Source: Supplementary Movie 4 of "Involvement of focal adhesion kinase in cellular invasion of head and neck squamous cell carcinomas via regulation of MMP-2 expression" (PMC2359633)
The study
The authors interfere with FAK, a tyrosine kinase located at cell-matrix contacts, in two human carcinoma cell lines, SCC40 and SCC38. They either express FRNK, a dominant-negative C-terminal part of FAK, or transfect siRNA against FAK, and compare the cells with empty-vector (pWZL) or control-siRNA cells in several cell behaviour assays.

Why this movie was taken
It belongs to the time-lapse tests of random movement of single cells plated sparsely, with serum, on fibronectin, collagen or Matrigel. The file has no descriptive caption; from the file order it is probably the FAK-siRNA cells, but this is not certain, and the cell line and substrate are not stated. It is a single grey-scale transmitted-light view with no fluorescent marker. The methods give a x20 objective and one image every 15 min for 12 h, but the file's frame count does not clearly match this. No clock or scale bar is visible in the frames supplied.

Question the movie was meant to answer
How do individual cells given this treatment move and what shapes do they take over time?

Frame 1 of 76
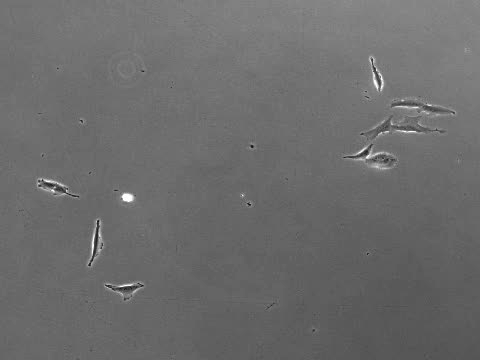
These are squamous carcinoma cells crawling singly on a matrix-coated surface, and each must repeatedly make and break its grip to move. Normally actin polymerisation pushes out a lamellipodium, integrins bind matrix beneath it, and myosin contraction pulls the body forward while rear adhesions let go. In other cells, FAK gathers at integrin clusters, autophosphorylates, recruits Src and acts through paxillin and p130Cas to promote Rac-driven protrusion and adhesion turnover; without it, adhesions often persist and migration slows. The movie, probably of FAK-siRNA cells, asks whether these cells still polarise, protrude and release their tails.

At the start most cells are attached and already elongated. In the sparse trio, one cell has a broad body drawn into a thin tail, probably a still-anchored rear; one is a narrow spindle with a small ruffled bulge along its side; and one is pulled between three points with concave edges, as expected when contractile tension acts between discrete adhesions. The other cells form a loose group, some touching, including flatter cells and one oval, granular cell. The bright, compact body near the trio is probably a rounded cell, mitotic, dying or poorly attached. Shape alone reveals neither direction of travel nor FAK level, and the movie has no control beside it.

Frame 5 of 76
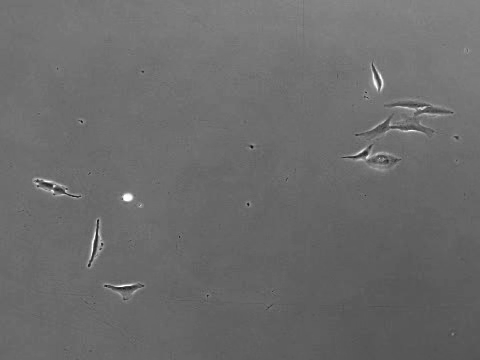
The cells are remodelling their ends and edges more than moving their bodies, so protrusion and retraction are both working but little of either has become net travel. In the loose group, two cells extend their left-hand tips by a short distance, and the oval granular cell draws out a pointed end, probably as actin-driven extension gains new adhesions there. Their flat neighbour pulls in its far arm, leaving a fine strand; a dark bead at the arm's end later lies farther out, separate from the cell. It could be a shed membrane fragment, but its outward shift also fits drifting debris. The small spindle shortens at its thin end and smooths.

In the trio, the tailed cell advances its broad end slightly while its tail tip holds, supporting broad-end-first polarity with a persistent rear adhesion. The spindle and three-pointed cell barely change, consistent with stable anchorage. Slow adhesion turnover could explain this, but so could ordinary pausing. Some successive frames repeat, so apparent pauses between them carry no biological meaning.

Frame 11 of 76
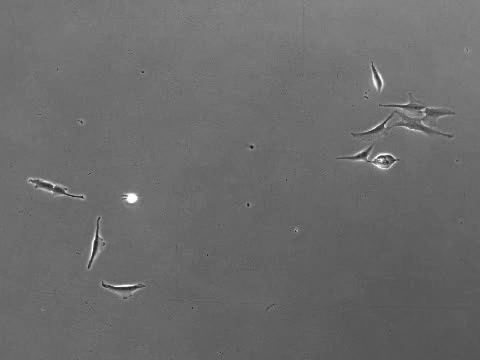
The cells are now stretching more than travelling: new protrusions form while old ends stay anchored. In the loose group, the flat cell reverses its earlier retraction and sends its lower arm back out until the tip reaches the dark bead, so actin-driven protrusion and new adhesion still work. The bead had stayed put until then, which argues against free drift; it is no longer separate, though whether the cell took it up is unclear. The long upper cell, below the small spindle, grows a pointed side branch, opening a new protrusive axis.

The oval granular cell quickly draws in its thin margin and becomes compact and bright-edged, keeping two pointed ends. This is probably adhesion loss with cortical contraction; mitotic entry is possible, but no chromosomes are resolved.

In the trio, the tailed cell lengthens at both ends, weakening my reading of simple broad-end-first movement. The rounded cell now bears fine projections on one side, either retraction fibres or early attachments. Tension without tail release would fit impaired FAK, but without a control this cannot be assigned.

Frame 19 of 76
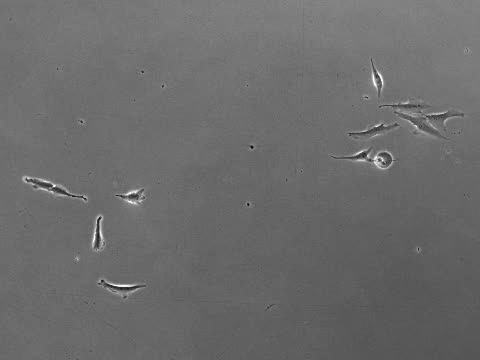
Adhesion release and fresh spreading now occur side by side, so these cells can still do both. Beside the trio, the rounded cell extends a process on one side, then several on the other, and flattens into an angular body. It is therefore alive and attaching, which rules out my earlier suggestion that it was dying; integrin engagement and actin-driven protrusion probably power this.

The neighbouring spindle holds its length, then quickly pulls in its lower end, losing about two fifths of its length over two new images; that end becomes a broad, ruffled edge merging with the side bulge. Sudden shortening after a long hold suggests tension overcoming a rear adhesion, and weakens a simple picture of tails that cannot release. The three-pointed cell keeps its two end anchors but draws its third point in to a small nub. The tailed "cell" shows a persistent bright cleft and may be two cells end to end.

In the loose group, the flat cell withdraws its lower arm again and leaves the dark bead behind, so it had not taken the bead up for good. The link between the flat cell and its left-hand neighbour also breaks. The long upper cell withdraws its side branch, while the right-hand cell grows a downward arm. The granular cell becomes spherical and stays so, which favours mitotic rounding, though no division is visible.

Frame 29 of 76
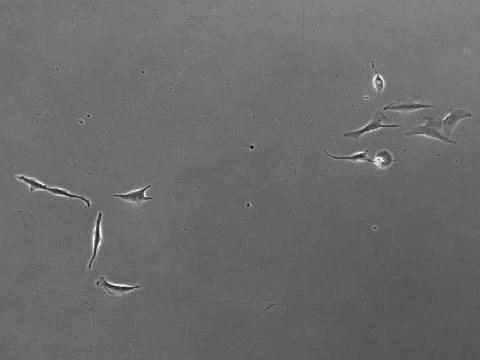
Some cells now complete the cycle of protrusion and rear release, though most still stretch in place. In the loose group, the flat cell holds its upper-left arm, then withdraws it rather suddenly while its opposite tip edges outward, shifting the body a little. This further weakens the idea that tails cannot let go. Its right-hand neighbour becomes a crescent with a broad thin edge, and the cell to the left raises a fan-like lamella, probably Rac-driven actin growth off the cell's long axis. The small spindle at the top of the group contracts into a compact body trailing a fine strand.

In the trio, the spindle quickly re-extends its lower end while its upper end holds, so the earlier retraction was a reversal, not a step. The newly attached cell resolves into three points with concave edges, as expected when contraction pulls against discrete adhesions. The former three-pointed cell, now a crescent, widens its end nearest the spindle into a forked foot. The tailed pair lengthens at both ends and thins.

The spherical cell is still undivided and looks more granular inside; such prolonged rounding makes mitotic delay or death as plausible as normal mitosis.

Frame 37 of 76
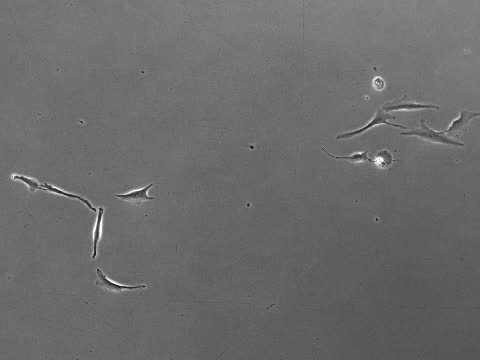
Cycling adhesion at one end continues to give these cells more shape change than travel. The trio's spindle repeats its earlier reversal: its lower end withdraws quickly into a blunt foot, pauses briefly, then shoots out again as a thin process, while its upper end stays attached and edges forward only slightly. Contraction probably overcomes weak adhesions there, and renewed protrusion rebuilds them. The tailed pair extends until its tip appears to touch the spindle's upper end, and its middle frays, supporting two cells that may be parting. The former three-pointed cell gives up one prong of its forked end and smooths into a tense crescent, so it still releases adhesions. The newly attached cell keeps its three points.

In the loose group, the right-hand crescent cell changes shape and stretches past the field edge, while two neighbours elongate and the fan-like lamella narrows. The compact upper cell loses its strand and rounds up, suggesting detachment, mitosis or early death. The granular sphere remains undivided, further weakening normal mitosis.

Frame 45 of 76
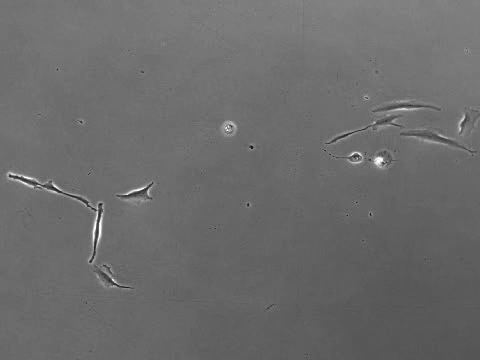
Adhesion is failing in a few cells while their neighbours keep stretching. The compact upper cell of the loose group sits rounded in place, then vanishes between two successive frames as a similar round cell appears far off, toward the trio. It has most likely lost its last attachments and been carried by the medium, since this jump is too sudden for crawling; detachment alone does not show death. The cell beside the granular sphere also lets go: its body contracts into a bright oval while its tail thins to a beaded strand still held at the tip, typical of retraction fibres. The sphere remains undivided.

Nearby, the left-hand cell pushes its tip outward and draws its middle into a narrow neck, and the lower-right cell raises and then resorbs a pointed side process as its long tip extends. In the trio, the former three-pointed cell pulls in the pointed end near the spindle and raises a ruffled lobe from its concave side, so it can start a new protrusive axis; its opposite tail begins to shorten. The newly attached cell holds still. The tailed pair narrows to a fine bridge and then thickens again without breaking, which supports two joined bodies but shows the link can still bear tension.

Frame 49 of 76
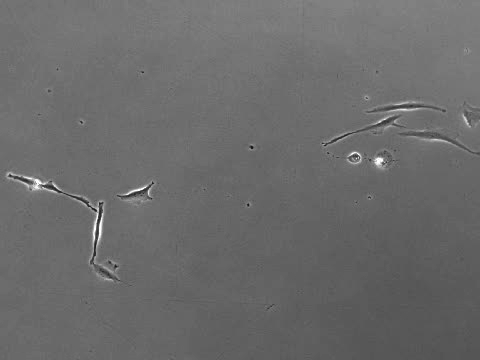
Release, stretching and new cell contact now occur together. The former three-pointed cell lets go of its long tail, which thins gradually and then collapses to a fine strand, probably a retraction fibre left as contraction pulls the body in. Its side lobe stays raised as a small, dark ruffle, while its opposite end comes to touch the spindle's foot. The newly attached cell holds still.

The drifting round cell disappears just as a bright, granular mass appears at the junction of the tailed pair and stays there, brightening. It may have lodged there, but the pair could instead be thickening or blebbing locally; the transfer itself is not seen.

In the loose group, the left-hand cell fills its narrow neck with cell body, probably by contraction-driven forward flow, so that neck was transient. The upper long cell lengthens at both ends. The contracted oval cell's tail breaks up into separate beads, supporting failed adhesion, and the granular sphere remains undivided.

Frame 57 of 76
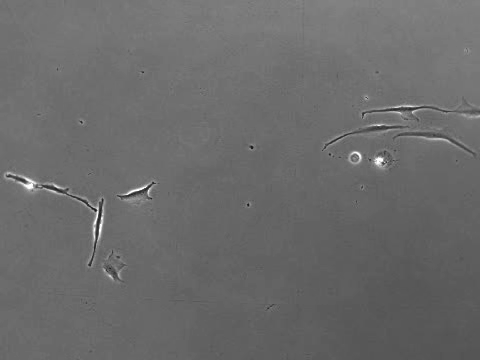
The former three-pointed cell in the trio is exchanging one adhesive axis for another. It quickly drops its contact with the spindle's foot and draws that end in, while its side ruffle unfolds into a broad, spiky lamella, probably through actin growth and new adhesions. This resembles contact inhibition of locomotion, but the ruffle preceded the contact, so simple repolarisation fits as well. Its body moves little. The spindle keeps its foot planted after the separation, and the newly attached cell holds still.

The tailed pair keeps its bright mass, but a narrow bridge now separates that mass from the right-hand cell, whose bulge smooths toward the spindle, supporting two joined bodies.

In the loose group, the upper cell extends until it appears to touch the cell at the field edge, then raises a lamella from its flank. The left-hand cell resolves its forked end into a single tip, and its lower-right neighbour pulls its far end slightly inward. The contracted oval cell completes its rounding, consistent with continuing adhesion loss; the granular sphere remains undivided.

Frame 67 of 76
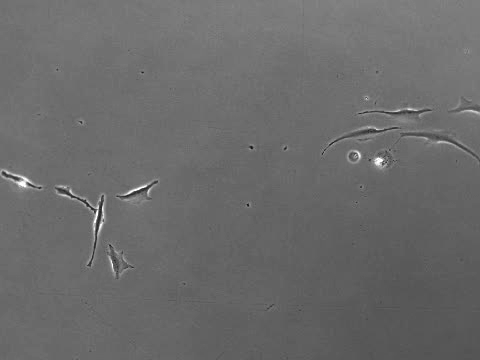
The tailed pair comes apart, confirming two cells rather than one. Their bridge thins to a fine strand and then breaks abruptly, between two successive images. The right-hand cell draws its freed end toward the spindle, which its other tip still touches, while the left-hand cell keeps the bright mass and a tapered tail. Opposing traction probably pulled the link to failure; delayed separation of daughter cells is possible, but no earlier division was seen.

The former three-pointed cell turns its spiky lamella into a few discrete points with concave edges, then narrows, as expected when contraction follows spreading.

In the loose group, the upper cell pulls its tip away from the field-edge cell; its flank lamella loses its spikes and flattens into a faint, broad sheet, so that protrusion persists in a thinner form. The lower-right cell extends its far end but withdraws its near end, leaving a fine strand toward the granular sphere, probably a retraction fibre. The sphere remains undivided. Tails and contacts thus still release, though most bodies travel little.

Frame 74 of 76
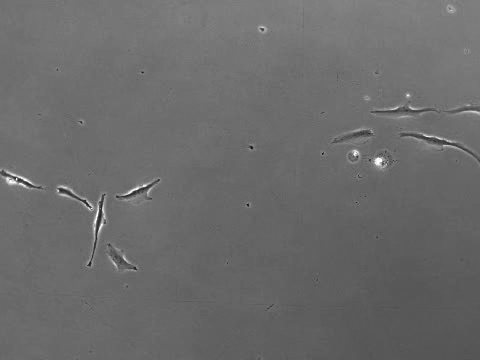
Several cells now release adhesions, and one turns this into a modest step. In the loose group, the left-hand cell quickly pulls in its curved tail, leaving a dark bead near the old tip, probably a shed membrane fragment. It then draws in its opposite end too, shortening into a compact body, so contraction outpaces new anchorage at both poles. The upper cell narrows its faint flank sheet and withdraws its rear tip after holding it, while its front edges forward and meets a thin process from the field-edge cell. This renewed contact argues against lasting repulsion after their earlier separation.

The right-hand cell of the former pair smooths its beaded process, then abruptly loses the spindle and is left with a blunt tip; the spindle itself stays planted. The former three-pointed cell drops its lower point and stretches along one diagonal axis, while the newly attached cell holds.

The rounded former oval cell gains a bright mass on one side, resembling the one in the granular sphere, which may mean it is dying. The sphere remains undivided.

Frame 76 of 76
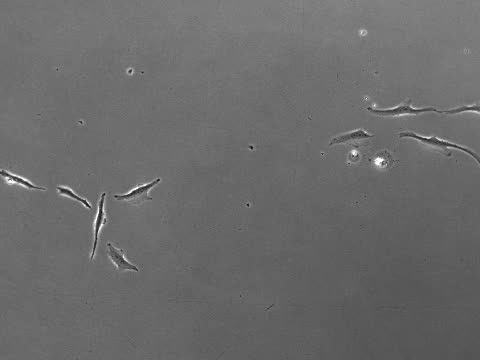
The spindle releases the foot it had kept planted: its lower end shortens between two successive frames, by less than a tenth of the cell's length, and becomes a narrow point, while its upper end holds. Contraction has probably overcome the adhesions there for a third time, less far than before and again without a clear step of the body.

In the loose group, the lower-right cell pushes a small lobe from its lower flank, probably by actin-driven protrusion off its main axis. The upper cell edges its rear tip back outward, partly undoing its recent withdrawal, and its link with the field-edge cell becomes a continuous thin bridge, so the renewed contact persists. The left-hand cell stops shortening and turns angular, with a fine point at one end, suggesting re-anchorage. The newly attached cell and the former three-pointed cell hold, and neither rounded cell divides or respreads.

The movie thus ends with protrusion and release both working but poorly coupled into travel. Impaired FAK signalling could explain this, but without a matched control it remains a guess.

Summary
These carcinoma cells crawl by extending actin-rich protrusions, gripping matrix through integrins, and contracting to pull old adhesions free. Protrusion, tension and release all work here, but they only sometimes combine into travel. Only 47 of the 76 frames are new images; at the stated 15 min interval they span about 11.5 h, close to the stated 12 h, so the times below are estimates on that basis. By frame 19 (about 2.75 h) a rounded cell beside the trio had attached, while the spindle withdrew its lower end, the first of three withdrawals (again before frame 37 and, less far, at frame 75). By frame 45 (about 6.75 h) one loose-group cell had rounded and detached, another was rounding, and a third had stayed spherical since about frame 16. The original three-pointed cell dropped its tail (frames 45–49), unfolded a spiky lamella, and turned onto a new axis. At frames 64–65 (about 10 h) a tethered pair separated.

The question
Partly. The cells are mostly spindles, crescents or angular bodies drawn between a few points, and they repeatedly extend and withdraw their ends (frames 1, 19, 45, 57, 76). Net travel is mostly under or about one cell length. The newly attached cell and the spindle's body shift about a third of a length; the original three-pointed cell moves about three quarters of a length toward the spindle; the left-hand cell of the loose group and its field-edge neighbour also shift. Lamellae appear but do not become lasting fronts (frames 45–67). Tails do release, so adhesions are not simply locked. The paper's other files show two cells (Movies 1 and 2) with broad, disc-like spreading not seen here, but their treatments are unlabelled too. The movie cannot show whether FAK loss causes this behaviour: treatment, cell line and substrate are unconfirmed, there is no identified control, and there is no scale.

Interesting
First, three loose-group cells rounded and neither divided nor respread in view; one detached and two stayed, gaining a bright mass (frames 16, 45, 76). The sphere stayed undivided for about 9 h, whereas a cell in Movie 1 rounded and divided within about an hour or so, which argues against normal mitosis. Yet a cell in Movie 2 also rounded and stayed undivided for about 6 h, so this is not peculiar to this movie. Reduced adhesion-dependent survival, mitotic arrest or poor culture health could explain it. The rounding is clear, death is only probable. Caspase and membrane-integrity dyes, a chromosome marker, and control and FAK-rescue cells would test it.

Second, the tailed pair stayed linked, its bridge thinning and recovering (frames 42–45), until it snapped (frames 64–65). In Movie 1 the daughters of a visible division stay joined by a similar narrow bridge for about 3 h before parting, so delayed daughter-cell separation is plausible here; two adherent neighbours pulled apart is the alternative. I am sure of the separation, not the origin. Earlier imaging with tubulin and midbody markers would decide.

Third, the spindle repeatedly withdrew its lower end while its upper tip crept forward by about 60% of the cell's starting length. The lower end kept returning to nearly the same place, so much of that advance became stretching rather than travel. Adhesion strength may differ between its poles; confidence is moderate, from one cell. Paxillin imaging with traction-force measurement and ROCK inhibition would test this.

